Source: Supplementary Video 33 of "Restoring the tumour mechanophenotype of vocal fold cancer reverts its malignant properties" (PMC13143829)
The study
The authors compare patient-derived vocal fold cancer cell lines from an early, mobile stage (T1) and an advanced, immobile stage (T3) with non-cancerous human keratinocytes (HaCaT). They ask how cell-matrix and cell-cell adhesion and mechanical forces affect cell behaviour.

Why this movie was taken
It belongs to a set of monolayer films in which each cell line is given either control IgG or antibodies that block integrins (α3, α6, α3 plus α6, or β1), which are cell surface receptors for extracellular matrix. Here a monolayer of T3 cells (UT-SCC-103) sits on plastic coated with collagen I and fibronectin, in medium containing the β1-blocking antibody mAb13 (10 µg/ml). Single panel, label-free greyscale transmitted-light images from an Incucyte S3, ×20, no fluorescent marker. One image every 10 min for about 24 h; the printed clock runs from 0 h to 22 h 40 min in the last usable frame. No scale bar. The authors measured velocities in such films by particle image velocimetry.

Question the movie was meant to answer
How do cells in a T3 monolayer move, individually and relative to their neighbours, over about a day when integrin β1 is blocked, and does this change with time?

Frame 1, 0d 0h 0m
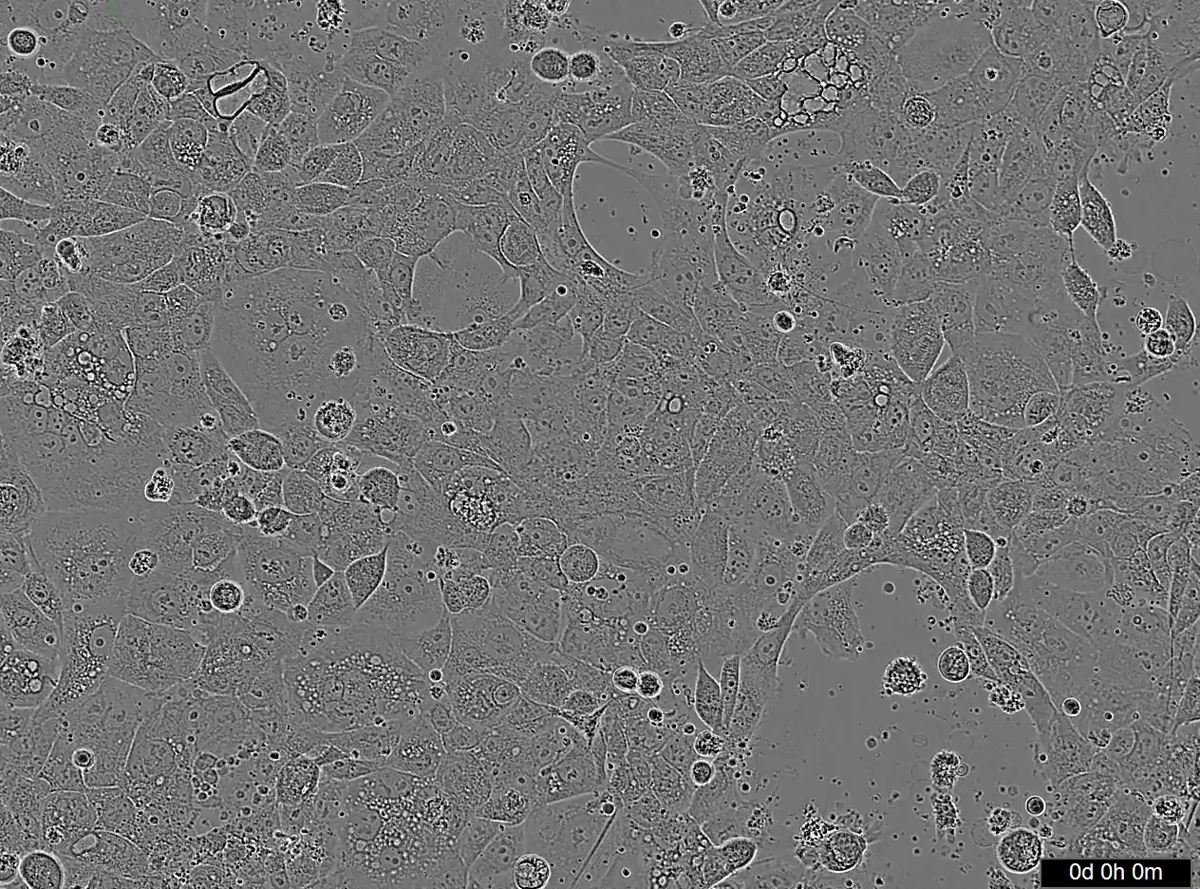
These T3 vocal fold carcinoma cells form a nearly continuous epithelial sheet, held from below by integrins gripping collagen I and fibronectin and at their sides by cell-cell junctions, probably cadherin-based. In such sheets, actomyosin pulls on both kinds of attachment, so cells can crawl by traction while their neighbours drag or restrain them. The antibody mAb13 is known to hold β1 in an inactive state, which should weaken the main collagen receptors and α5β1 on fibronectin. It spares αv integrins paired with other β chains, and the laminin receptor α6β4. The film asks whether cells with this grip impaired still move, and whether they move together or slip past each other.

At the start most cells are still spread and in contact, so any block already acting has not stripped the sheet off. The sheet is very uneven: small, tightly packed cells adjoin huge flattened ones, and some cells are full of vacuoles. It also has cell-free gaps, some bordered by smooth, concave edges and stretched cells, which suggests tension along those margins. Smooth round cells may be in mitosis or loosely attached, while granular, blebbed ones among debris are probably dying. One frame cannot show motion, or tell antibody effects from the culture's prior state.

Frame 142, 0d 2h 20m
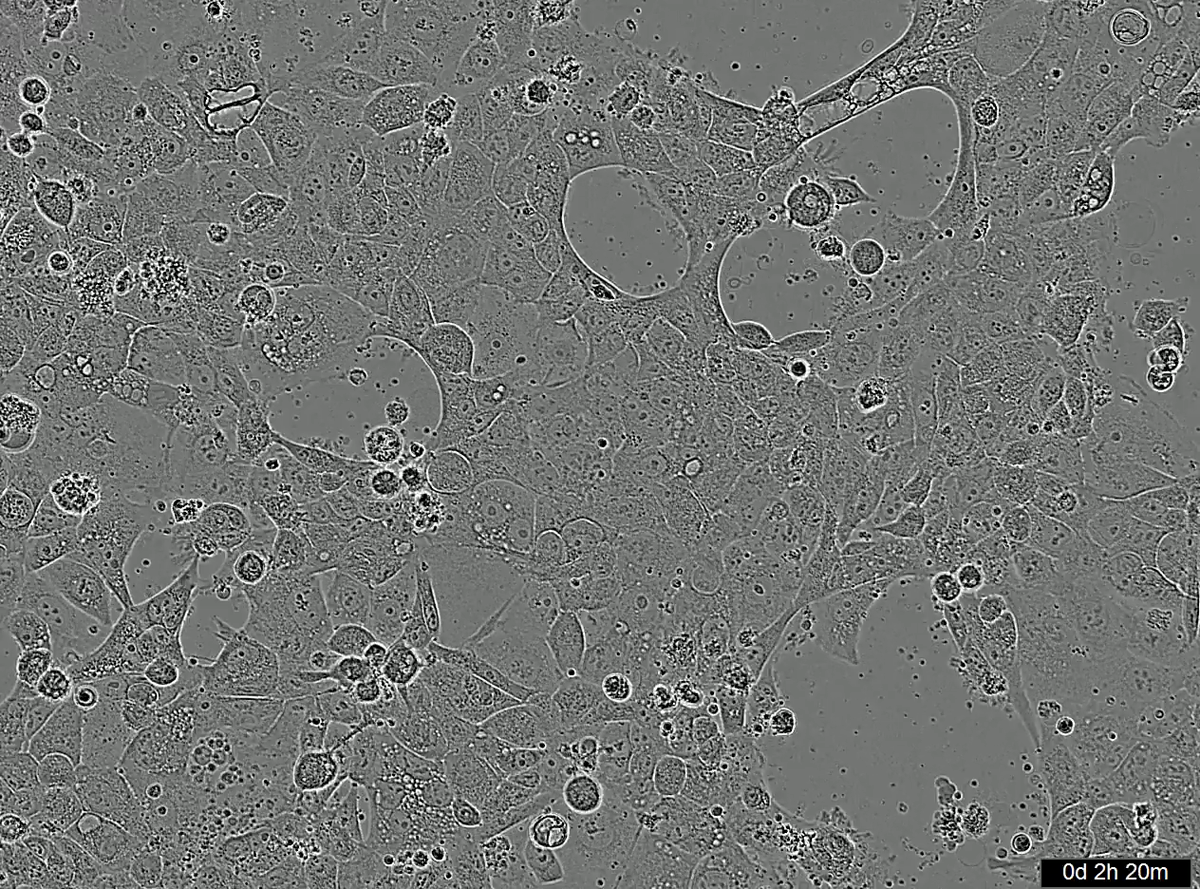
The sheet is tearing open in several places while most of its cells stay joined, as expected if actomyosin tension now locally exceeds the grip on the matrix. Smooth open substrate roughly doubles by 2 h, to about 3% of the field. Left of centre, the breach starts with a neighbour: a cell bordering the huge flattened, apparently multinucleate one draws up into a sphere from about 0 h 40 min, baring a crescent by 1 h, and breaks into clumps at 1 h 40 min, so it was probably dying. The giant then draws in its own lower margin and the gap widens. The vacuolated cell near the top is stretched into a strand between two openings. Smooth concave rims and spindle-like bridges suggest that junctions hold and transmit load while basal attachment yields.

The loss is uneven: the lower-right gap keeps roughly its outline, a spread cell still clings at its edge, and a small clearing near the centre left is now covered by cells. Crawling and spreading therefore continue, perhaps through αv integrins. Weakened β1 adhesion fits, but dying cells or culture handling could also open gaps; only the IgG control can separate these.

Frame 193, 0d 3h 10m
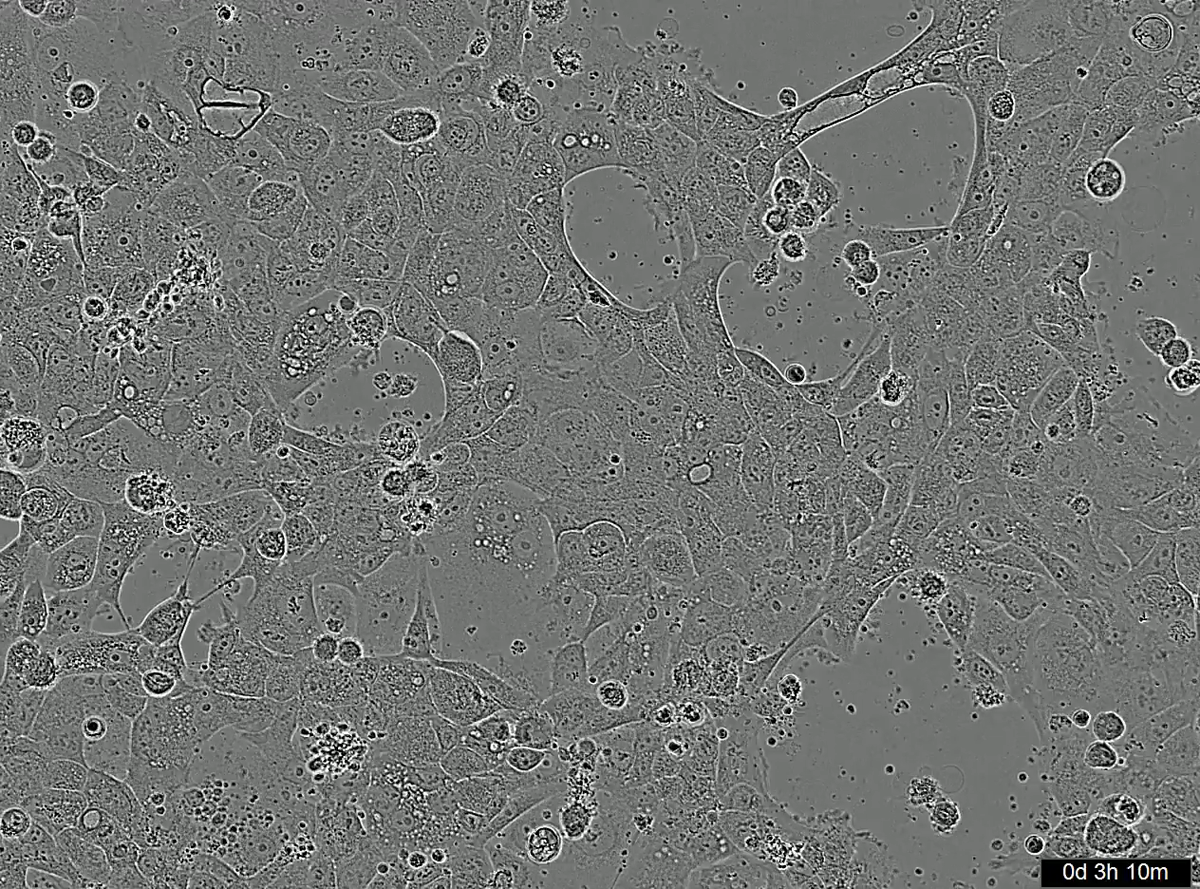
The sheet's tearing has largely paused, so contraction and spreading now look closer to balance. The gaps beside the central bridge keep smooth, concave rims and much the same extent, suggesting that tension persists while the remaining attachments hold. The huge flattened cell whose retreat helped open the left-hand gap now extends a thin lamella over part of it, while its granular body narrows and compacts. Cells elsewhere send stretched processes into gaps, so β1 blockade has not abolished protrusion; αv integrins or residual β1 activity could support it.

Proliferation continues too: left of centre, a rounded cell becomes two-lobed at 2 h 40 min and two round daughters by 2 h 50 min. The large round cell in the upper gap instead breaks into a cluster of smaller round bodies, either multipolar division or death. Granular remains over the left of the sheet are drawn into a string, probably by cells moving beneath them.

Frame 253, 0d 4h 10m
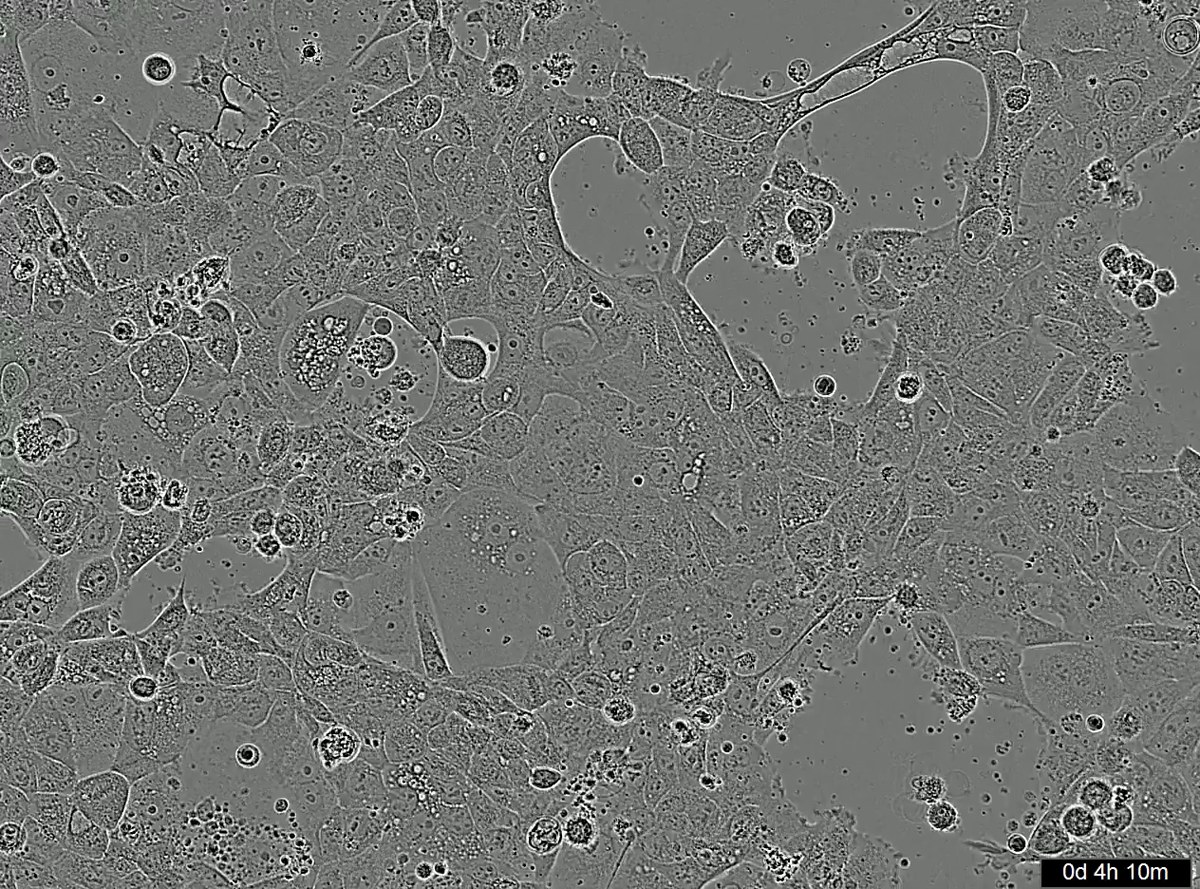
The sheet now remodels by local give and take: some margins are pulled back while nearby cells spread into the bared substrate, so total open area changes little. On the gap right of the central bridge, the bridge-side margin retreats and its cells straighten into spindles from about 3 h 50 min, as expected where a junction-linked, tensed edge loses basal anchorage. Across that gap, the rounded cells flatten and extend into it. If these came from the large round cell that broke up earlier, multipolar division becomes likelier than death.

The two daughters left of centre flatten into the sheet by about 3 h 30 min, so re-spreading after mitosis survives the treatment, whether through αv integrins, residual β1 or junctions. A strand spanning the lower-left gap retracts, yet cells then narrow that opening. Farther in, one flat cell draws up into a thick oval within half an hour, possibly entering mitosis or losing grip; it has not divided.

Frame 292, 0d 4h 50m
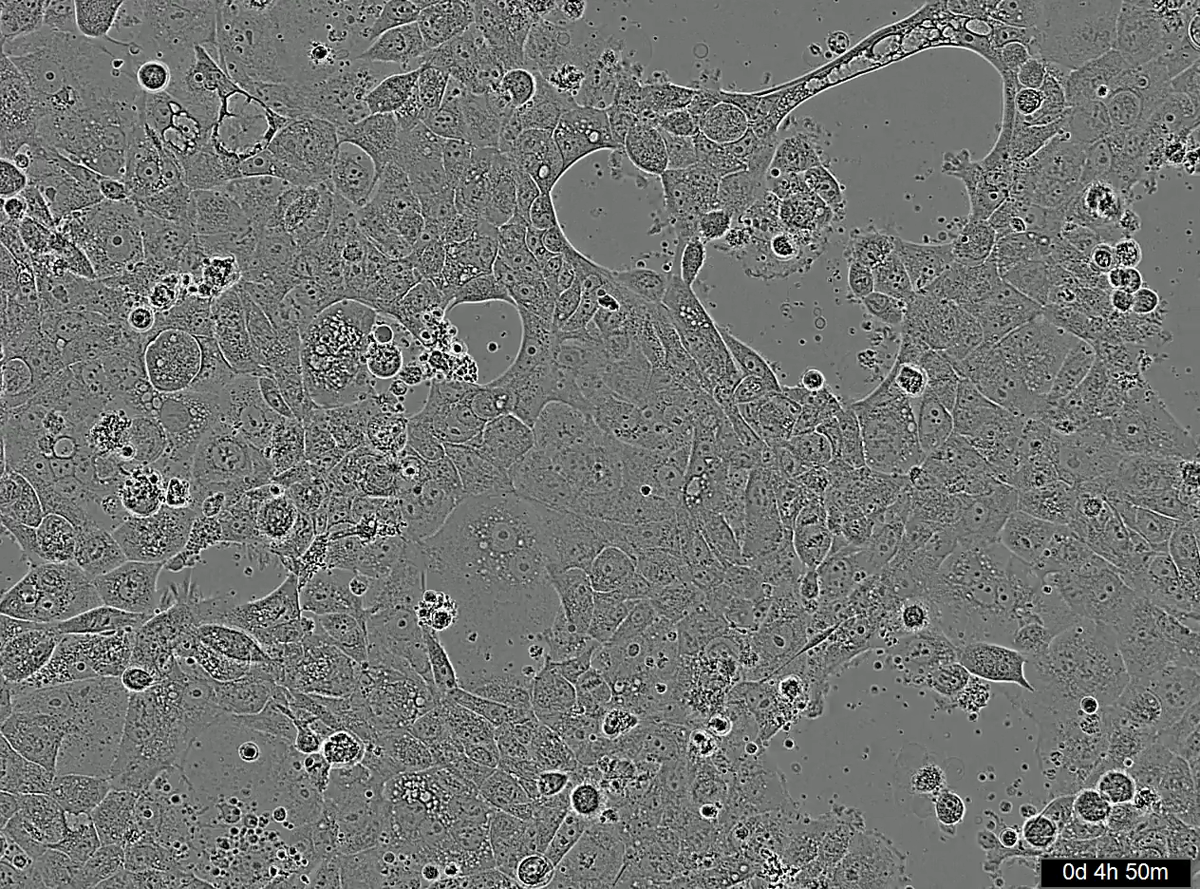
Local loss of cells and of adhesion now opens the sheet more than spreading closes it in its upper half. Beside the vacuolated giant cell, a smooth oval cell breaks into blebbed, granular clumps within ten minutes, by 4 h 20 min. That is too abrupt for division and probably apoptotic. Its neighbours are left around a widening hole with a taut, concave rim, as expected when a load-bearing cell is lost and the remaining junctions hold.

On the central bridge, a flat triangular cell draws up by about 4 h 20 min, and the adjoining margin peels off the matrix, leaving fragments on the substrate. Only a narrow neck of compact cells now separates the two upper gaps, so tension is probably concentrated there. Opposite it, the cluster near the earlier break-up keeps spreading behind a broad granular margin, and the lower-left gap stays narrowed. At the lower-right gap, a tethered cell shortens its tail into a spindle. β1 blockade could favour such retraction, but dying cells may weaken the sheet independently.

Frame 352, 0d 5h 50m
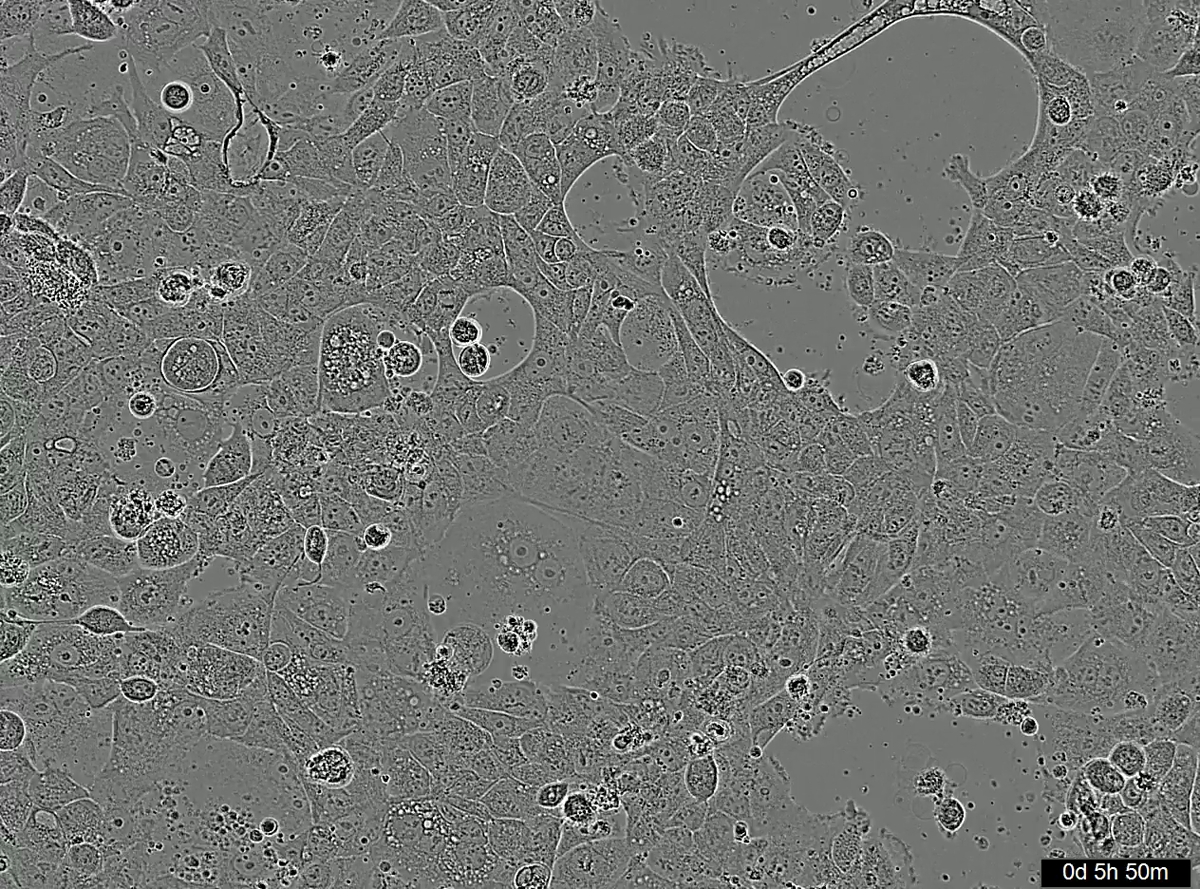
Spreading now regains ground over retraction around the central bridge. The narrow neck does not tear the two upper gaps into one: the cell cluster opposite flattens and comes to abut the bridge, while ruffled cells advance into the left of these gaps. The lower-left gap is now largely covered, and ruffled lamellae from above and below narrow the lower-right gap. Protrusion therefore persists under β1 blockade, probably through αv integrins or residual β1. The right margin of the largest gap still retreats smoothly, consistent with tension.

Left of centre, several neighbouring cells shift together toward the bridge, suggesting that junctions transmit motion. Individual grip remains unsteady: a flat triangular cell there draws up into a compact, tailed body from about 5 h 30 min. At the lower-right gap, the tethered spindle rounds by 5 h 10 min, then re-spreads against its neighbours.

Beside the giant vacuolated cell, the blebbed clumps condense into two round bodies by 5 h 30 min. Blebbing division is thus an alternative to my earlier apoptotic reading; whether they re-spread would help decide.

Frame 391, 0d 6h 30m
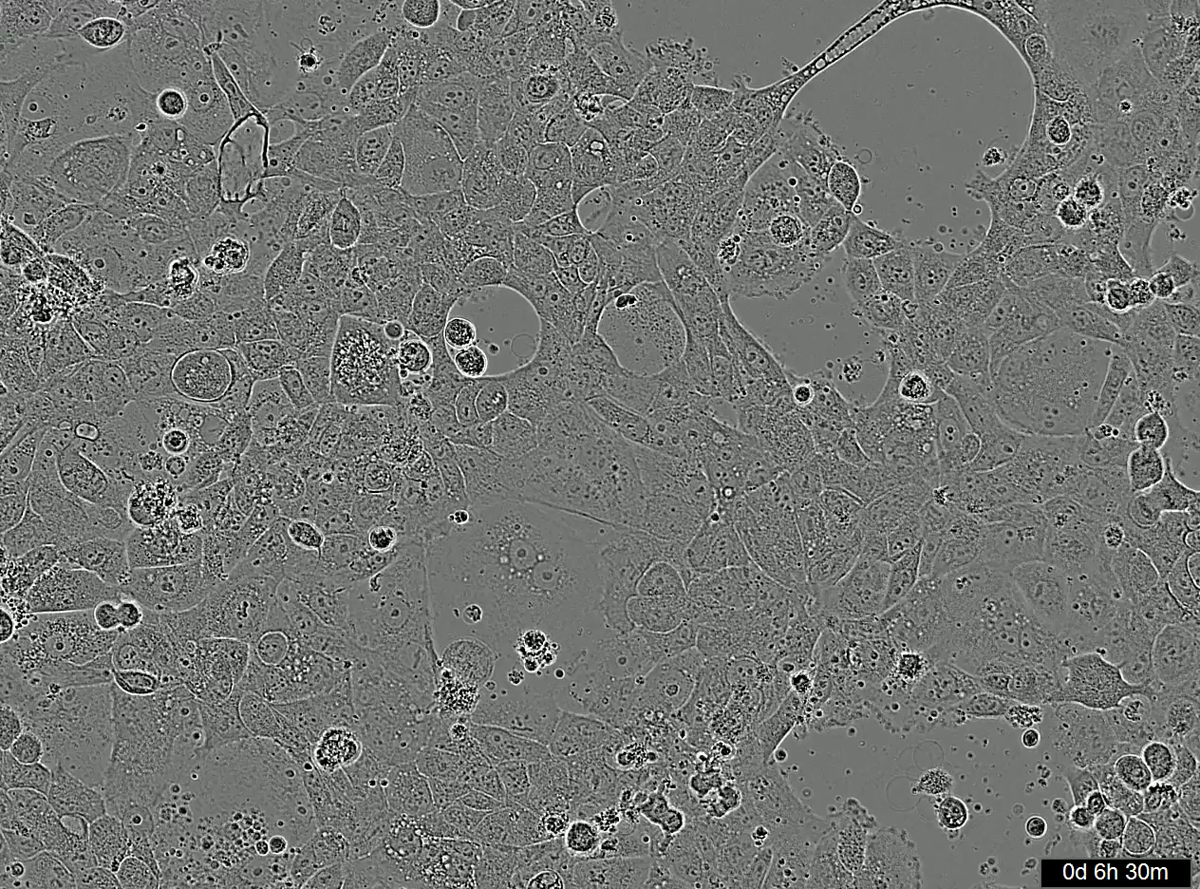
Division now accounts for some of the shape changes I had read as unsteady grip. Left of centre, the tailed cell that drew up from about 5 h 30 min blebs violently at 6 h, resolves into two smooth cells by 6 h 10 min and flattens into the sheet by 6 h 30 min, so its drawing up was probably mitotic entry. Lower down, a spindle tethered across the former gap rounds between 6 h and 6 h 10 min and is two-lobed by 6 h 30 min, consistent with cytokinesis. Blebbing division is therefore plausible beside the vacuolated giant too, but that pair still has not re-spread.

Cells meanwhile close the small lower-left opening, and between 6 h 20 and 6 h 30 min shrink the gap left of the central bridge to a small hole, so spreading still works under β1 blockade. The largest gap keeps its taut rim. Several cells near the right edge draw up from about 6 h 20 min, and one toward the lower right contracts to a spiky outline, suggesting locally failing attachment or, for the rounder ones, mitosis.

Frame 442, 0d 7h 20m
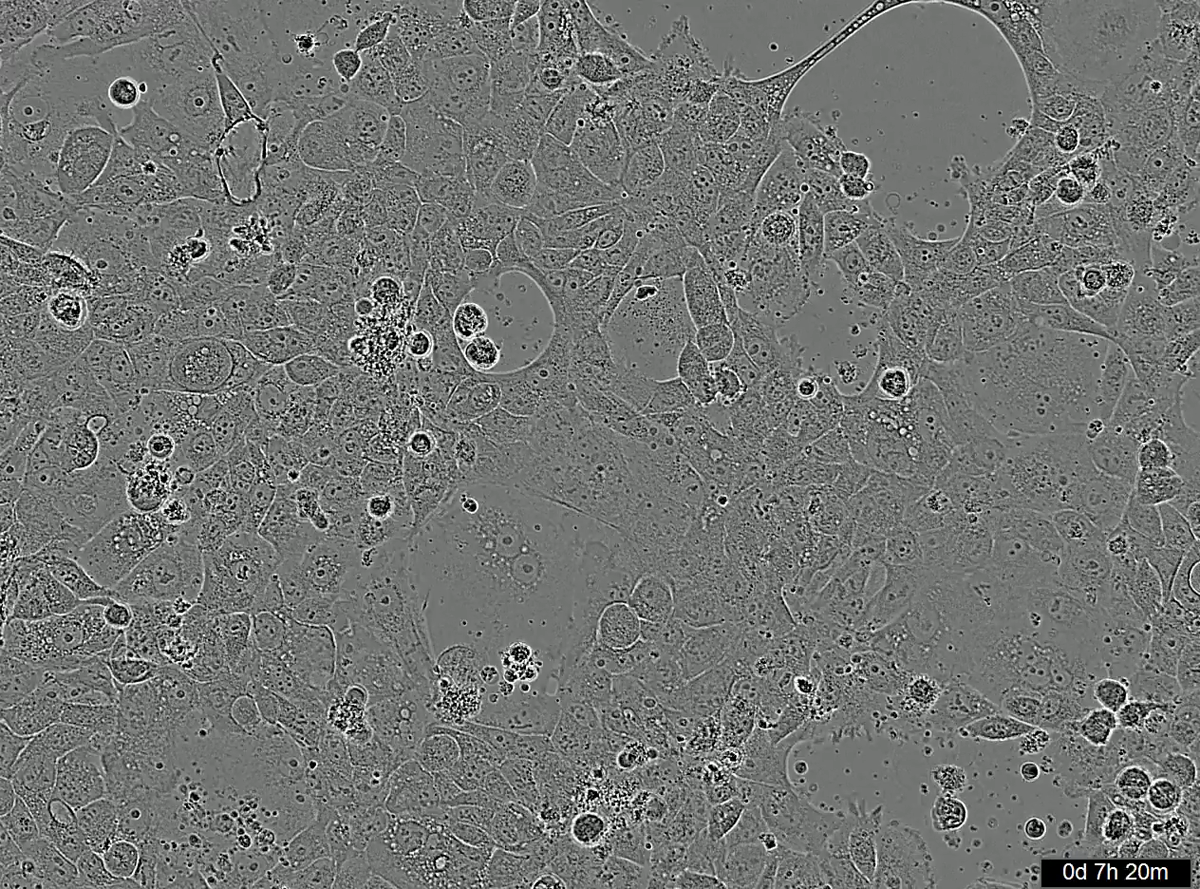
The sheet loses the giant cell left of centre without tearing. This multinucleate cell, whose retreat helped open the first gap there and which then filled with vacuoles, stays flat and straight-edged until 6 h 40 min, breaks into blebs across its whole footprint by 6 h 50 min and shrinks to a small clump by 7 h 20 min. So abrupt a collapse suggests apoptosis or rupture. Its neighbours move in beneath the remains, so death of even a very large cell need not leave a gap with β1 blocked. In other epithelia, neighbours seal such sites with basal lamellipodia as well as a purse string (PMC7810754).

Mitosis also continues. A round cell on the largest gap's edge becomes two-lobed by 7 h 10 min, then two round cells. Of the lower-left pair, at least one flattens from about 6 h 40 min, supporting cytokinesis. The spiky cell toward the lower right narrows to a spindle, rounds by 7 h 10 min and blebs into lobes, so division now rivals failing attachment as an explanation.

The pair in the round hole remains unspread, weakening my suggestion that it arose by division. The main gaps change little, consistent with tension and spreading near balance.

